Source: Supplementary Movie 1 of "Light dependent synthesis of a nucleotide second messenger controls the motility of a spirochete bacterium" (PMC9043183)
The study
The authors film living cells of Leptospira kobayashii, a spirochete bacterium isolated from soil in Japan, and test whether illumination affects their motility and which gene might be involved. Leptospira have one flagellum per cell end, inside the periplasmic space, and move by rotating the coiled cell body.

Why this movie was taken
It is part of the basic description of wild-type (WT) cells, with no mutation or added drug. Cells in liquid EMJH medium in a flow chamber are seen by dark-field microscopy (40x objective, halogen lamp, 400-750 nm) and recorded at 30 frames per second. There is no fluorescent marker: objects appear bright because they scatter light. A single field is shown, first in low light (label "Light OFF", about 0.2 µmol/m2/s, not full darkness), then in stronger light (label "Light ON", about 26 µmol/m2/s). The lamp also lights the image, so overall brightness changes with the condition. The paper does not identify the round bright spots. No clock is printed; playback speed is not stated. Scale bar 50 µm.

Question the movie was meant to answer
Does the movement of wild-type cells differ between low and high light, and if so, how and how soon after the switch?

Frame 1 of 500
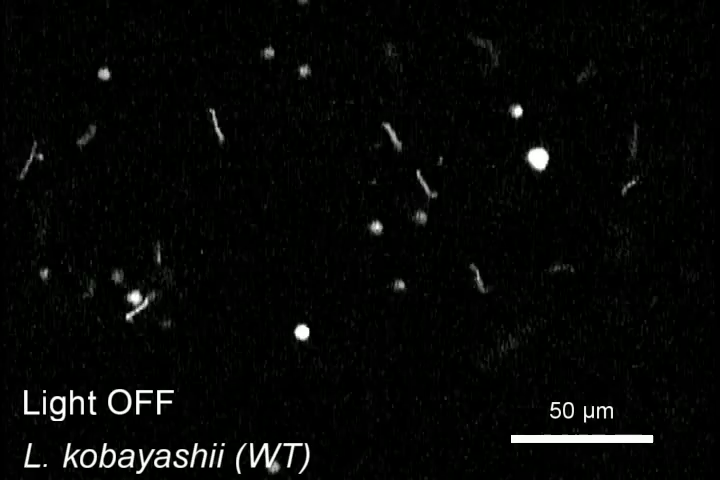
The system is a population of Leptospira kobayashii, thin spirochetes suspended in liquid medium. Each in-focus cell shows as a slim rod roughly 10-12 µm long because its body scatters light; the coil of the body is too fine to resolve here. In Leptospira generally, a flagellum anchored near each pole lies under the outer membrane, and ion-driven motors turn it against the cell cylinder. The rotating flagella bend the ends into a spiral or a hook and roll the coiled body. A spiral leading end with a hooked trailing end gives directed swimming, whereas matching ends usually make the cell spin in place; changes in motor direction allow reversal. The experiment asks whether stronger light alters this motor output, and how quickly.

For now the cells are in the low-light baseline, about 0.2 µmol/m2/s. They are scattered singly and point in many directions, with no obvious gathering or alignment. Several are faint and blurred, probably because they lie at other depths in the chamber, although movement during exposure could add to this. One rod has a bent end, consistent with a hook, but a single frame cannot show whether it or any other cell is swimming. The round bright spots are unidentified and could be medium particles or rounded cells.

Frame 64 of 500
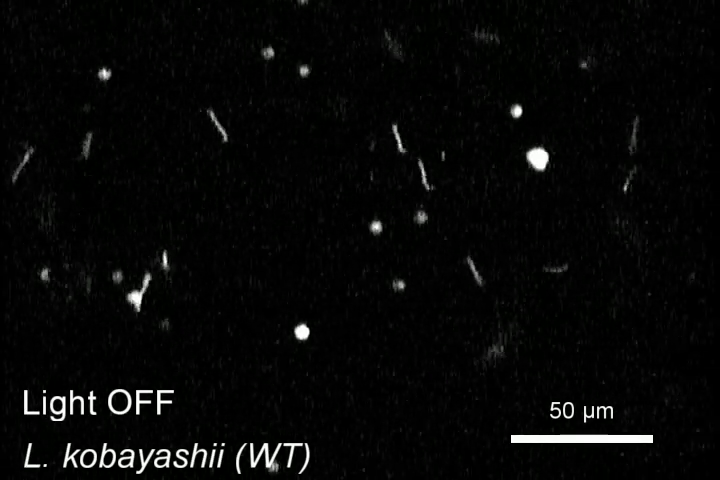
In low light these cells stay almost where they are: none makes a sustained run over these 63 frames (about 2 s if playback is real time). Most in-focus rods shift by only about 1-3 µm, less than a third of a body length, and turn modestly. They move in different directions, so bulk flow is unlikely. Thermal agitation could produce much of this jostling, so it does not prove swimming.

The ends of several cells look bent at one moment and nearly straight at another. Bent ends turning in and out of view as the body rolls would do this, probably with some motor activity, but sampling this sparse cannot separate motor-driven rolling from passive rotation. The cell beside a round spot pivots and comes to overlap it; whether it is attached is unclear. Faint cells remain faint near their original places, which favours depth over motion blur. The round spots stay fixed, perhaps stuck to the glass. The baseline is therefore one of little net displacement.

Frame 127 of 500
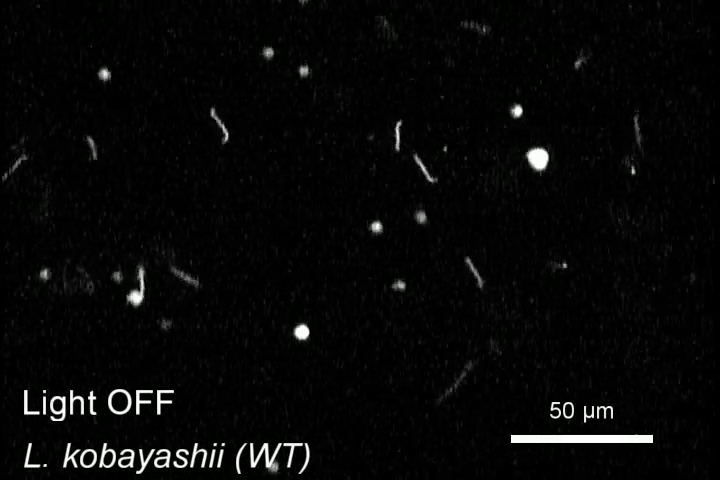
Most cells are still going nowhere in low light, but at least one now appears to be swimming. A faint cell below the main group moves steadily along its own long axis, covering roughly 15-20 µm (about 7-9 µm/s if playback is real time). Such directed travel is hard to explain by thermal jostling, although tilting into the focal plane could exaggerate the distance. This qualifies my earlier baseline: low light does not abolish propulsion.

Another cell, beside the one at the round spot, lengthens from a short bright streak to a full rod as it tips into the focal plane, and drifts about 9 µm in a different direction, arguing against flow. Its neighbour keeps one end at the spot while the other swings, which makes attachment more likely.

Several nearly stationary cells change curvature, and one ends with both ends bent. In Leptospira, matching ends favour spinning without travel, so active motors with balanced thrust are plausible here, but rotation itself is not resolved.

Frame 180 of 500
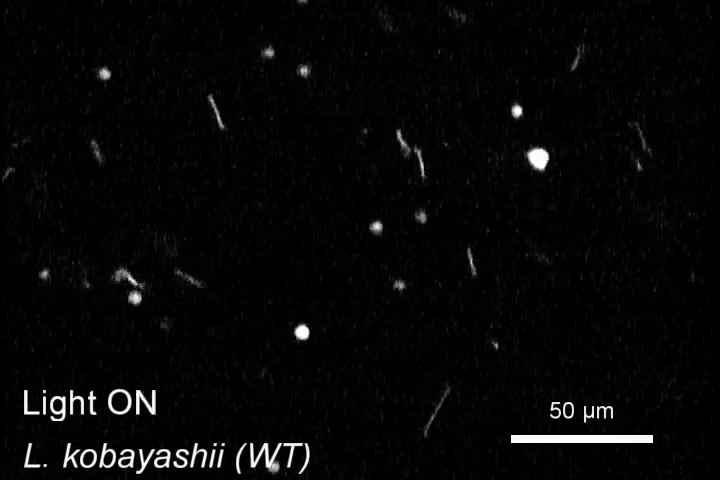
For nearly all of this interval the cells are still in low light, and they keep the mixed baseline of small shifts, pivoting and one slow run. The faint cell below the main group continues along its long axis for another 12 µm, about 7 µm/s in real time, and sharpens into a rod roughly 20 µm long, clearly longer than its neighbours. This strengthens the case for active swimming in low light. Most other rods shift by 5 µm or less, and two neighbours bring their ends close together.

The cell at the round spot swings away, its near end separates from it and its far end reaches the next small spot, so my attachment reading now looks wrong or the contact was brief.

The label changes to "Light ON" only in the last three frames, about 0.1 s. No burst, stop or shared change of direction is visible, but the cells are no brighter than before, so the stronger light has probably not reached them yet and no response should be expected.

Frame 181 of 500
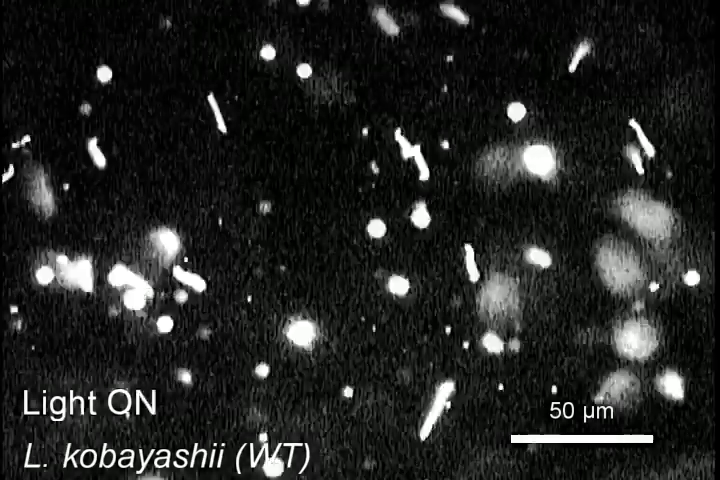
The cells receive the stronger light only now, about 0.1 s after the label changed: between these two consecutive frames everything that scatters light brightens at once, about five-fold on average, which sets the real start of the stimulus.

The cells have not yet visibly reacted. The paired cells, the rod below the main group and the other in-focus rods keep their positions and orientations, looking thicker only because stronger scattering saturates the image. The hazy ovals and extra spots are probably out-of-focus cells or particles that were too dim to detect, not arrivals.

One frame is about 33 ms in real time, during which a cell swimming at 7-9 µm/s would advance only about 0.3 µm. Any pathway from light sensing to the flagellar motors therefore cannot be judged yet. From here, motion should be compared using cells already visible in low light; the rod below the main group matters most, because it was the low-light swimmer.

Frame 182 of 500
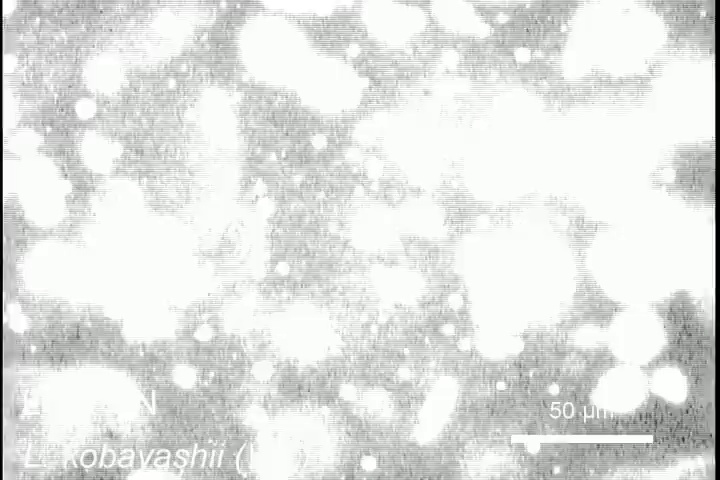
The cells are still at the very onset of the stimulus, and nothing here can be read as a motor response. Scattered light rises again, about six-fold in this one frame, so most cells merge into saturated patches through camera overexposure rather than swelling or clumping. The onset therefore spans at least two frames, with the previous frame only partway up.

The cells and particles that can still be picked out have not moved detectably: the rod below the main group keeps its place and tilt, and several small round spots stay put. The rest, including the paired rods, cannot be followed. At most about 0.3 µm of travel would be expected per frame at the earlier swimming speed, so a motor change starting now would be invisible anyway. The reaction time should be counted from this rise, once individual cells can be resolved again.

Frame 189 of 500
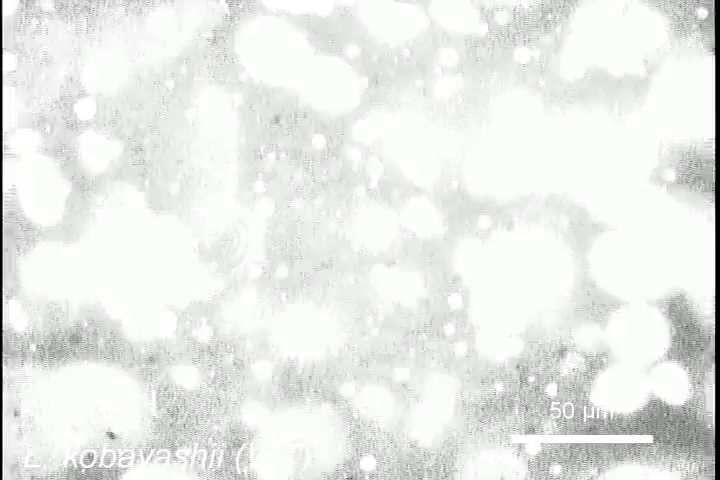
The cells have now had roughly a quarter of a second of stronger light (if playback is real time), and no motor response can be seen. At the earlier swimming speed of 7-9 µm/s, a cell would have advanced only about 2 µm, which the overexposed halo around each cell would hide. The rod below the main group, the swimmer of the low-light phase, keeps its place and tilt as far as its blurred outline allows, and the round spots remain fixed, so there is no sign that the switch set up a flow or shook the chamber. A large, immediate run by this rod is therefore unlikely, but a change in flagellar rotation, a stop or a reversal could go unseen.

Brightness rises, dips and rises again while the patches stay put, so cell outlines grow and shrink through exposure, not behaviour. The onset is an unsteady transition, not a simple ramp, and the light actually reaching the cells remains uncertain until it settles.

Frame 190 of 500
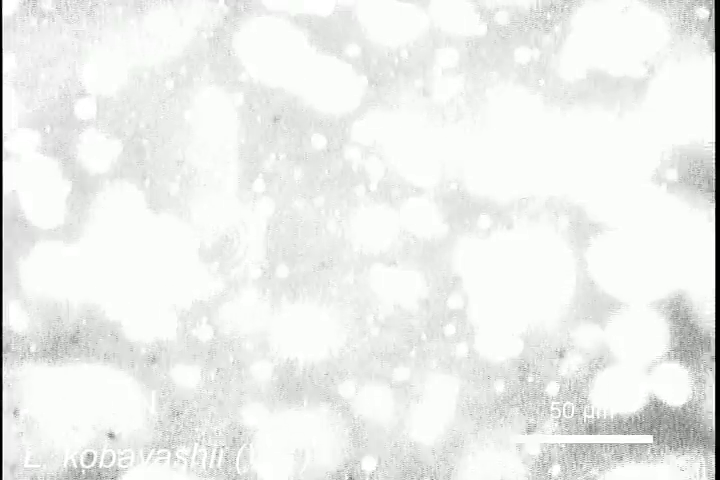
The cells show no detectable change over this single frame (about 33 ms in real time). The saturated patches around them and the small round spots between them keep their places, and slight differences in their outlines are no larger than the exposure flicker already seen during this transition. A cell swimming at the earlier 7-9 µm/s would advance only about 0.3 µm, far less than the width of its overexposed halo, so stillness here does not mean that the flagellar motors are unresponsive. It does rule out a sudden bulk flow or a jolt to the chamber, which supports reading later movement as the cells' own. Whether light changes motor rotation or the rate of reversal must wait until the rods can be resolved again.

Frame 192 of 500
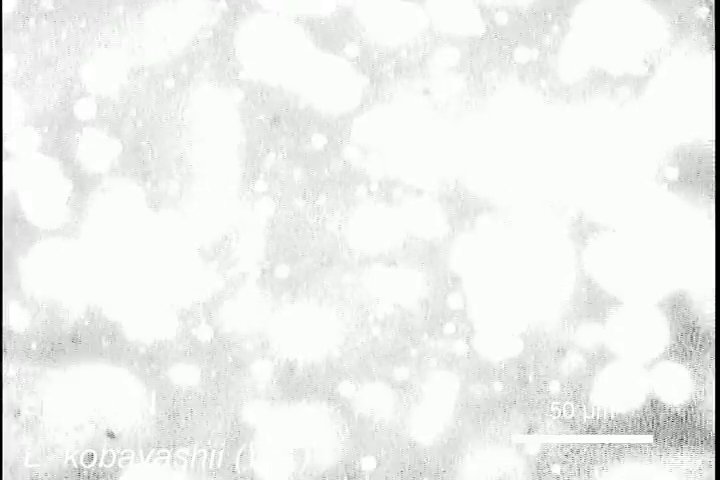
The cells still give no readable motor response about 0.37 s after the brightness first rose (if playback is real time). Over these two frames (about 67 ms) a cell swimming at the earlier 7-9 µm/s would advance only about 0.5-0.6 µm, and the saturated patches and larger round spots hold their places. Two patches near the middle of the field merge and some faint specks fade, but this goes with the continuing exposure changes and is not evidence that cells met or left.

The time elapsed is nonetheless biologically meaningful. In *E. coli*, a chemical stimulus can alter flagellar switching within a few tenths of a second, so a comparably fast light pathway here, if one exists, could already be acting on the motors. Such an early change in rotation or reversal would be hidden by the overexposure, so the shortest response delay may be unmeasurable in this movie.

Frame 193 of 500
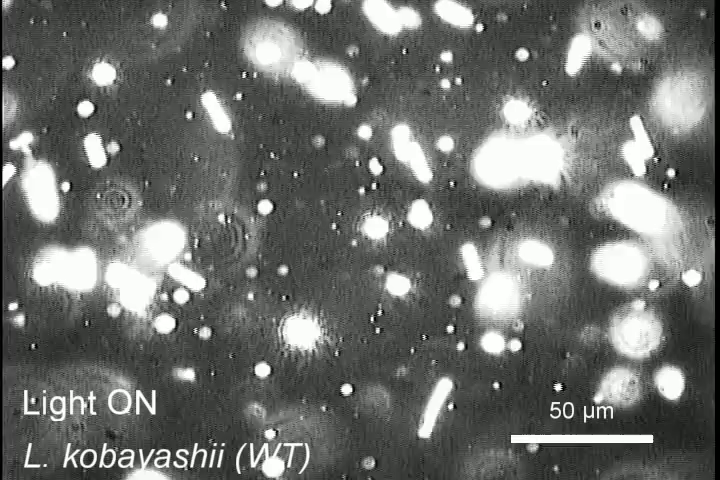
The cells can be followed individually again about 0.4 s after the brightness first rose (if playback is real time), and the first readable change is a stop rather than a burst. The long rod below the main group was the low-light swimmer. At about 7 µm/s it should have advanced roughly 3 µm while hidden, yet its midpoint lies within about 1 µm of where the glare began, with the same tilt. Its flagella have therefore stopped giving net forward thrust, at or very close to the light step; with one cell, a coincidental pause remains possible.

Other isolated rods also lie where their patches were, and the round spots have held position, arguing against flow or a jump in the recording. For less well-resolved cells, displacements of a few micrometres could still have been hidden, so brief runs or changes in flagellar rotation remain possible.

The merged areas separate into distinct rods and defocused bodies, confirming that they were not clumps. This change takes a single frame, far too fast for cells to disperse, and probably reflects camera gain or exposure rather than a return to low light.

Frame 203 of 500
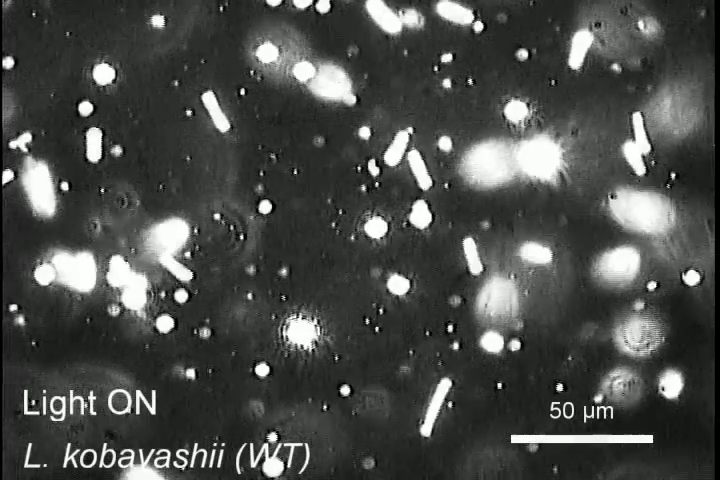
Several cells now appear to be moving under their own power, about 0.4-0.7 s after the brightness first rose (if playback is real time). The clearest, in the left-hand cluster, is the cell that tipped into focus and drifted in low light. It now travels along its long axis for roughly 4-5 µm in 0.33 s, quickening to about 17-20 µm/s by the end and heading opposite to its earlier drift. Two other rods, one near the upper right and one right of centre, advance about 2 µm, each roughly along its own axis. Their directions differ and the round spots stay fixed, so flow is unlikely. The flagella of these cells are probably giving net thrust. In the central pair, one cell pivots while the other begins to slide away along its axis, although falling glare exaggerates the gap.

This is an early rise in motility: the fastest cell already exceeds the low-light swimmer's 6-9 µm/s, though shrinking halos make short distances uncertain. The response differs between cells. The rod below the main group, the former swimmer, stays stopped, and several others barely shift.

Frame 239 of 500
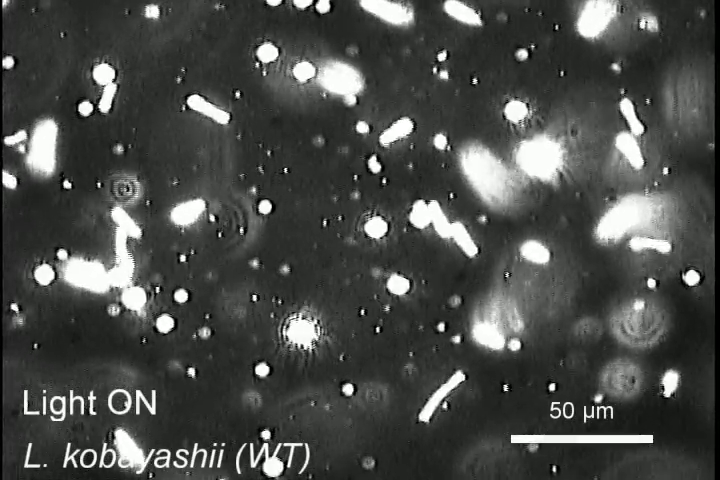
More cells are now swimming, and faster than the low-light swimmer, about 0.7-1.9 s after the brightness rose (if playback is real time). The left-hand swimmer keeps going steadily along its axis for about 23 µm, near 20 µm/s. A rod toward the upper left and the lower cell of the central pair each cover about 17-18 µm, near 15 µm/s, in nearly opposite directions, while the round spots stay fixed. This strengthens the early motility rise suggested in my last note; glare cannot explain it.

The pair's other cell turns clockwise through roughly 200° while advancing only about 6 µm, too fast for thermal rotation of such a long rod. Its motors are probably active but give little sustained thrust.

The change is uneven in kind as well as size. The rod below the main group, the former low-light swimmer, does not resume its run: it creeps about 4-5 µm backward along its axis, bends, and turns clockwise by about 20°. Light may raise motor output or change how the two ends are paired; neither is resolved here.

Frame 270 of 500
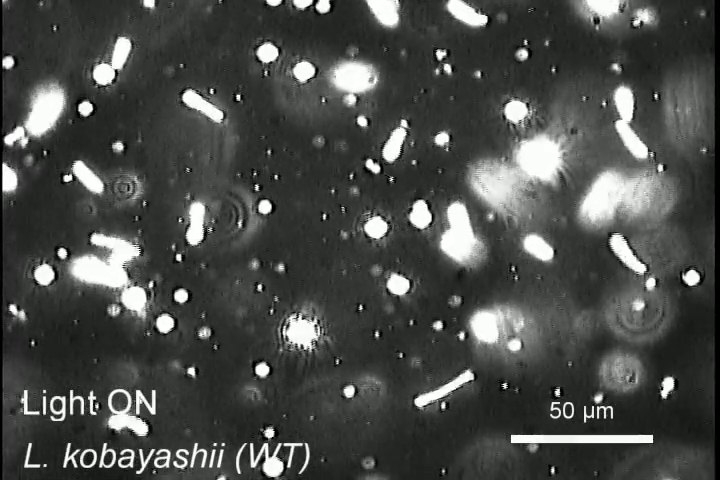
The cells remain highly active about 1.9-3.0 s after the brightness rose (if playback is real time), but swimming and turning now separate more clearly. The left-hand swimmer leaves its cluster in a straight run of about 21 µm along its axis, still near 20 µm/s. Another cell, toward the upper left, passes a round spot without stopping and covers about 16 µm. Both are probably sustaining unequal thrust at their two ends.

A right-hand rod, which had sharpened into focus just before, travels similarly fast (roughly 20 µm of path) but curves through more than half a circle, ending only about 9 µm from its start. Net displacement therefore understates its motor activity. Several other rods turn by 100° or more while shifting only about 4-5 µm, and the long rod below the main group continues its slow turn by another 20°. The clearest turners share a clockwise sense, perhaps because the rolling coiled bodies interact with a nearby chamber wall. Nearly stationary rods among them argue against swirling flow. Motility stays raised but uneven.

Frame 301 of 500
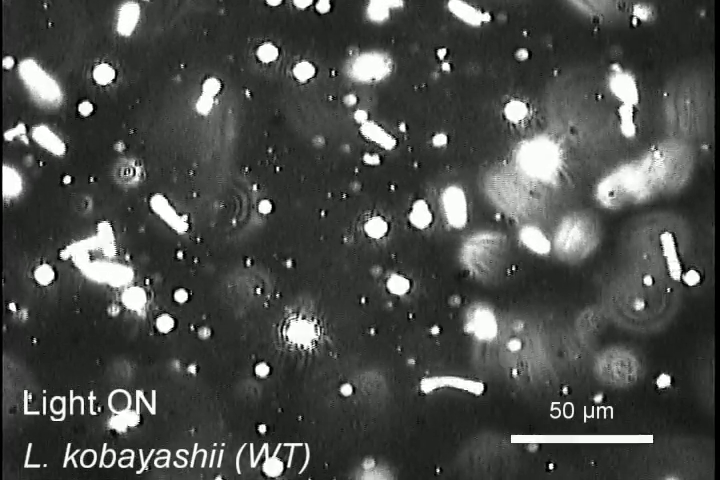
The cells stay highly motile about 3-4 s after the brightness rose (if playback is real time), so this is no brief startle. The left-hand swimmer keeps running straight along its axis, about 19 µm at a steady pace. The right-hand rod continues its curved run, with about 22 µm of path and only 15 µm net, turning clockwise through more than half a circle. Other in-focus cells also turn clockwise, by 100° or more, while shifting 5-10 µm, and a rod near the lower left spins well over half a turn almost in place. Torque is thus being spent on runs, arcs and spinning, probably according to each cell's end shapes.

A strongly defocused cell at the left turns the opposite way, by about 75°, while advancing some 11 µm. Because it lies at another depth, this fits my wall-interaction idea, though one cell proves little. The long rod below the main group arches and turns clockwise by about 30°, still slow but faster than before. Thermal motion would turn a body of this length by only a few degrees per second, so its motors are probably active even without travel.

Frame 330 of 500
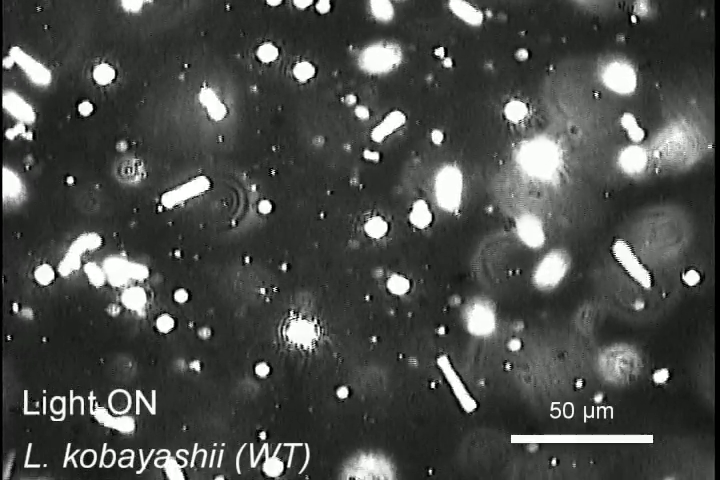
The cells remain fully active about 4-5 s after the brightness rose (if playback is real time), with no sign of adaptation. The long rod below the main group straightens and swings steadily clockwise by nearly 60° almost in place, about twice the angle it covered in the previous second. This is an acceleration of the turn it has been making since it stopped running, not a first response. Its motors are probably delivering torque but little net thrust, so light has turned this cell from a slow runner into an in-place turner.

The right-hand rod keeps its pace, following about 21 µm of path but ending only 14 µm away as it curves clockwise by roughly 150°. Three other in-focus rods turn clockwise by about 100° or more, and the left-hand swimmer, now near the left edge, runs about 14-16 µm along its axis.

A hazy cell near the right-hand rod sharpens while travelling about 14 µm, so it is probably swimming toward the focal plane. In-plane distances therefore underestimate some runs.

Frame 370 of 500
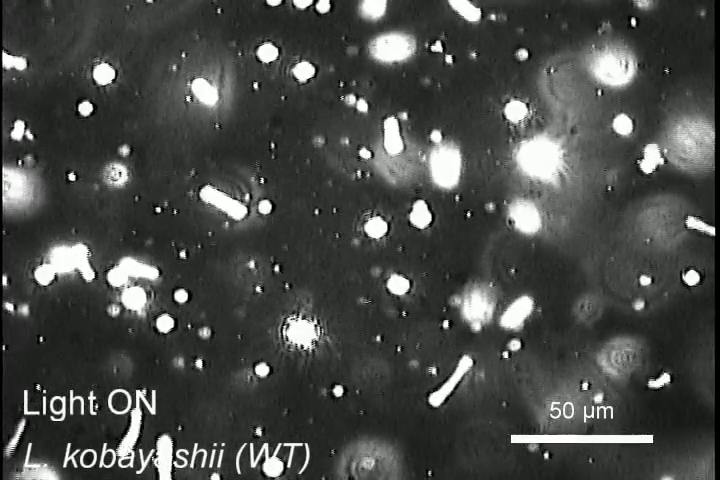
The cells still swim and turn vigorously about 5-6.3 s after the brightness rose (if playback is real time). The right-hand rod covers roughly 30 µm, over 20 µm/s, and begins to leave the field. Its tight clockwise curve opens into a nearly straight run without slowing, so propulsion persists while turning weakens, perhaps because its ends changed shape or it moved away from the wall.

Other cells keep turning rather than travelling. An upper-left rod rotates clockwise by about half a turn and a lower-left one by roughly two-thirds, both nearly in place, and the long rod below the main group swings another 75° or so while bending. None visibly reverses its sense of turning, which suggests sustained torque rather than frequent motor switching, although body roll is unresolved.

A hazy cell right of centre sharpens as it swims about 19 µm along its axis, probably approaching focus. The fixed round spots again exclude flow.

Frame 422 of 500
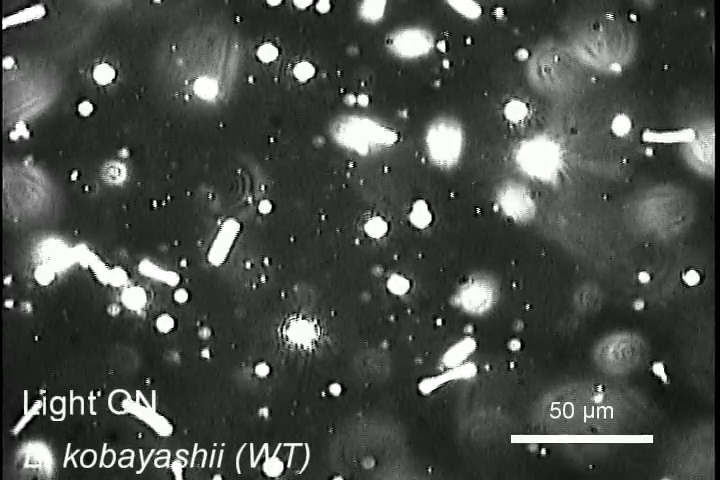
The cells keep their high motility to about 8 s after the brightness rose (if playback is real time), with no clear adaptation. The defocused cell right of centre runs steadily along its axis for about 25 µm, near 14 µm/s, coming up beside the long rod. Its straight path while in-focus cells turn fits my wall-interaction idea, if it swims at another depth.

The in-focus rods still turn clockwise. One at the lower left makes roughly three-quarters of a turn while shifting only about 8-10 µm, and one near the right edge tips into view and turns about 180° while shifting about 11 µm. A rod left of centre, which earlier turned by more than 100° per second, now turns only about 85° in 1.7 s while advancing 14 µm, so its arc has opened. Thrust and turning can evidently change separately within one cell, perhaps through end shape or distance from the wall. The upper-left rod that had been turning nearly in place shortens to a round spot: it has probably tipped end-on, so its motion can no longer be read.

The long rod turns only about 30°, more slowly than before, so activity also varies within one cell over time.

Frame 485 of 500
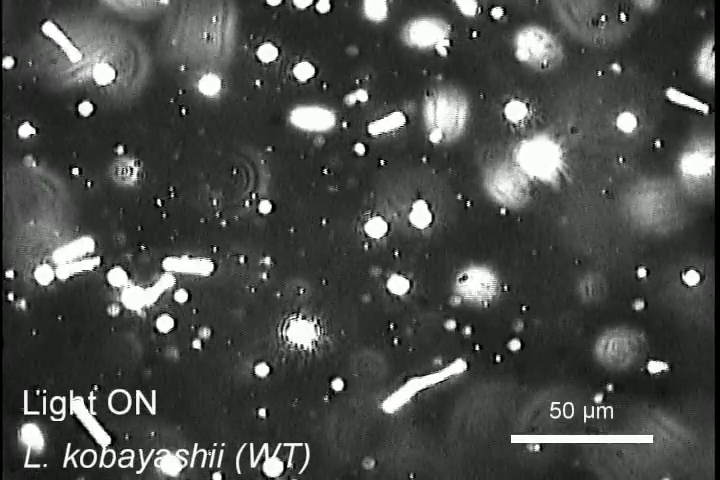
The cells keep their raised motility to about 10 s after the brightness rose (if playback is real time), so there is still no sign of adaptation. The straight runner that came up beside the long rod carries on along its axis for about 26 µm, near 12 µm/s, first overlapping the long rod and then lying almost end to end with it. The apparently kinked, 33 µm body is therefore two cells, not a growing one. The long rod is hardly displaced, so the runner probably passed at a slightly different depth.

The clearest in-focus turners all still rotate clockwise. One central rod turns about 140° almost in place, two in the left-hand cluster turn by about 100° or more, and the lower-left rod turns about 190° while shifting some 20 µm. A shared sense held for seconds favours sustained torque near a wall, although body roll and flagellar direction remain unresolved. The fixed round spots again exclude flow.

